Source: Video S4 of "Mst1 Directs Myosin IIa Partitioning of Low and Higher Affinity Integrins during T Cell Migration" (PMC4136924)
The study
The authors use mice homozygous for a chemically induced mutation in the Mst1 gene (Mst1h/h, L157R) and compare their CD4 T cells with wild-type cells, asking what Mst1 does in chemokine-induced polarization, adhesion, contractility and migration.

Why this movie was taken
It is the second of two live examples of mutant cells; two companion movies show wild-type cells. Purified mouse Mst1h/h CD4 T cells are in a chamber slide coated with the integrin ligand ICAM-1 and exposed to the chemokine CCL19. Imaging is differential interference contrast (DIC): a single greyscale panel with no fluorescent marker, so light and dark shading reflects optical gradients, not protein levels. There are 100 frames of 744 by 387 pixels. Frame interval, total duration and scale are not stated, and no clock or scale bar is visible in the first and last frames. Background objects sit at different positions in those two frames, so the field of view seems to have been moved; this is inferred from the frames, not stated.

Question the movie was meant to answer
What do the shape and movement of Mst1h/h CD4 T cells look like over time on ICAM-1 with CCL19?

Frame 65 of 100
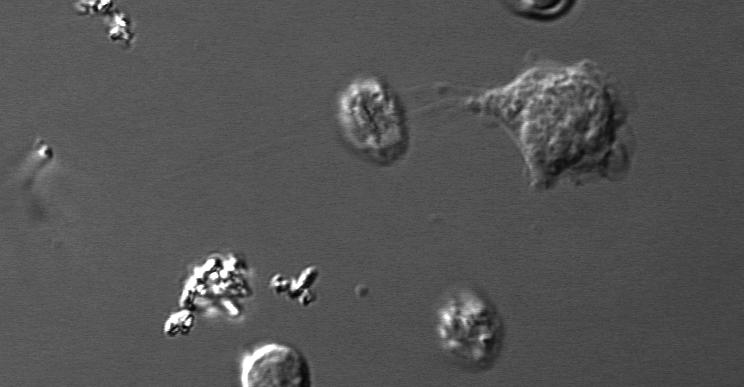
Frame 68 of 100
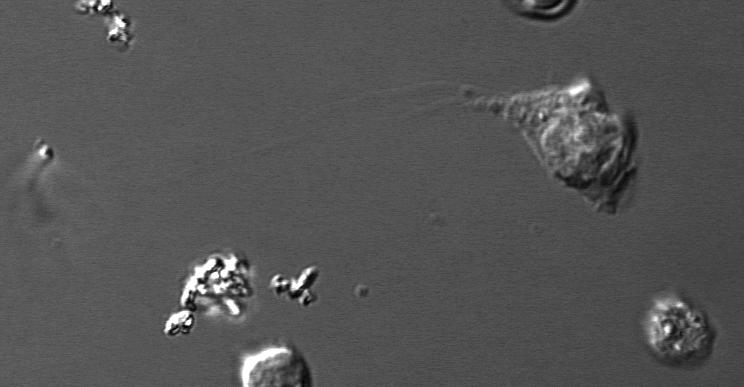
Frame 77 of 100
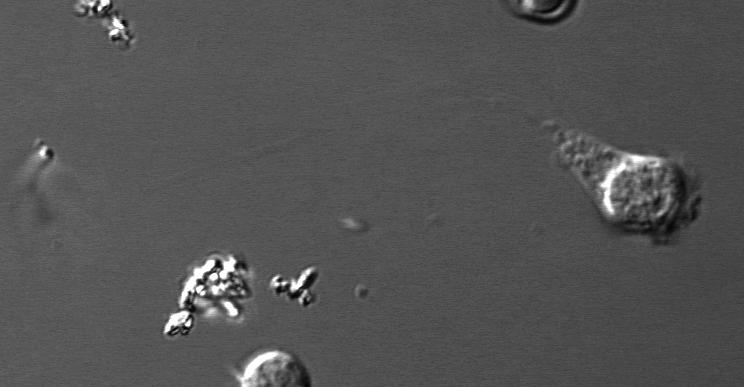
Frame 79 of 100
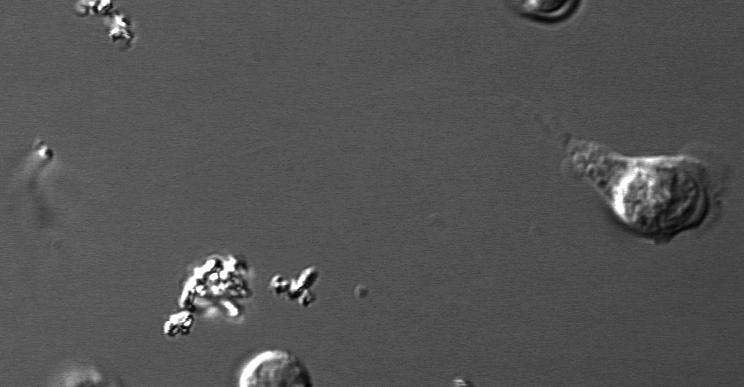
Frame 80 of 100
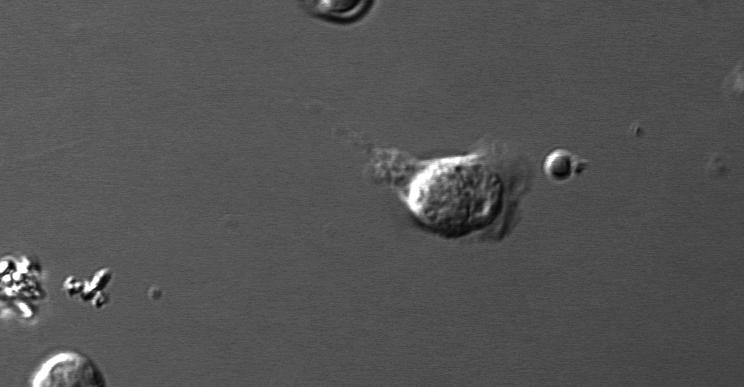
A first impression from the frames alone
A small bead on a curved trailing fibre advances at about the tail's speed while the fibre keeps the shape of the old path. Seen: a small round bead sits a short way behind the tail tip on one of the fibres. In the fixed close-ups (65, 66, 68, 71, 74) it moves forward step by step and keeps a roughly constant gap to the tip. The fibre behind it still follows the old curved path instead of straightening. Inference: the fibre may be reeled in along its own track, sliding through weak contacts, or membrane or cargo may travel along a fixed fibre. Both differ from the notes' picture of a taut tether pinned at its far end. Established: migrasomes form on retraction fibres left on the substrate, so a bead moving with the tail does not fit a migrasome left in place. A sliding fibre would add friction without needing distant LFA-1 bonds to break.

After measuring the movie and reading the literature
A bead follows the tail along a curved fibre
Behind one crawling mutant T cell a small swelling kept pace with the tail while the fibre behind it kept its old curved outline, but in a second mutant cell a similar swelling lagged and stopped, and the movies cannot show whether the fibre itself slid.

As a T cell crawls it can draw thin membrane fibres from its rear. The first reader saw a bead keeping pace with the tail while its fibre kept the shape of the old path, and suggested that the fibre is reeled in or that material travels along it.

The observation holds for this cell. One continuous bead is present from frame 62-63 to 75-76. It forms from an elongated swelling behind the tail. Over frames 64-75 it moved 76.9 px and a tail vesicle 75.3 px, at steady focus. The fibre outline stayed within a pixel or so, and the line is in the sample, since it moves with the stage jump.

Matched speed is not general: it was measured in 1 of 2 mutant cells. In the other, the bead moved 52 px while the cell's rear edge moved 82, then nearly stopped, on a fibre that kept its bend after the turn. Short knobs also ride close behind a wild-type tail, so part of this may be the ordinary ragged tail.

The test that would decide the mechanism, a mark on the fibre, cannot be run in DIC. As a substitute I asked whether the fibre's brightness profile slides forward. It fitted no slide best in 5 of 5 later frame groups. However, when I built a synthetic 70 px slide, the method recovered it in only 4 of 10 noise draws. Sliding is therefore disfavoured, not excluded. A tether held only at its far end is disfavoured because both fibres stay curved, although fading contrast and slower far beads in the second movie would suit stretching.

My preferred reading, about even odds, is a swelling drawn along a fibre attached at many points. A knob tied to the tail by a strand is the main rival.

The source paper describes long uropods and difficult detachment, and none of the passages or its four figures viewed shows beads or fibre behaviour. Elsewhere the parts are known: puncta moving along retraction fibres and swellings along pulled tubes, fibres anchored along their length, and thin rear extensions in T cells with blocked LFA-1 release.

What is left is a small new case, seen in two mutant cells with differing bead speeds. Cause, membrane flow, LFA-1 and Mst1 are untested.

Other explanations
(a) Knob or branch node of the ragged tail, tied to it by a strand, about 25%. For: small nodes link bead and tail in frames 68-72; similar knobs ride with the wild-type S1 tail; constant gap. Against: the S3 bead is left behind.
(b) Whole fibre slides along its own track, about 15%. For: speed ratio 1.02; two late S4 beads both advance; the slide test has low power. Against: zero shift fits best in 5 of 5 groups; S3 bead stops while the cell moves on. Local slip near the base is not excluded.
(c) Taut tether pinned only far away, stretching evenly, about 6%. For: in S3 beads further from the tail are slower, and S4 contrast falls as stretching would give. Against: both fibres stay curved after the turn; in S4 frames 84-91 the distal bead moves no slower than the proximal one (52 vs 44 px). The predicted ratio (0.77 from the visible end, nearer 1 if the unseen fibre is longer) is not decisive.
(d) Drifting debris, relay of stationary beads, focus, stage or fixed-pattern artefact, together about 4%: continuous track, stable sharpness, line moves with the sample.

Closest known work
Nearest: PMC9950420 (passages opened). In NRK cells small puncta could move along retraction fibres and coalesce into swellings, and swellings on tubes pulled from membrane vesicles could move along the tube. Same: mobile swelling on a fibre. Different: other cell type; no bead speed against the tail in the passages read.
PMC11900186 (passages opened): fibres anchored at tips and discrete points along their length; bulges prefer branch points and may vanish. Accounts for the kept curve.
PMC2994845 (passages opened): calpain-inhibited T cells on ICAM-1 draw out thin LFA-1-bearing rear extensions that rupture; no moving beads in the passages read.
PMC7617726 (review, passages opened): tension-driven pearling.
PMC6334941 (abstract only): particle transport in membrane tethers.
Left as new: one bead tracked at tail speed on a T-cell fibre that kept its curve, and one that lagged.

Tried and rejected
Automatic tail-tip segmentation merged the bead with the cell; the tail vesicle replaced it. The first kymograph's dark panel was blank and was redone. A faint static spot as tracking control was at noise level; cluster registration and the stage-shift test replaced it. The full-profile slide test included the bead region; the bead-free version with a synthetic control replaced it and lowered my confidence against sliding. The first S3 cell mask was unreliable; an edge measure replaced it, with two frames spoilt by floating cells.

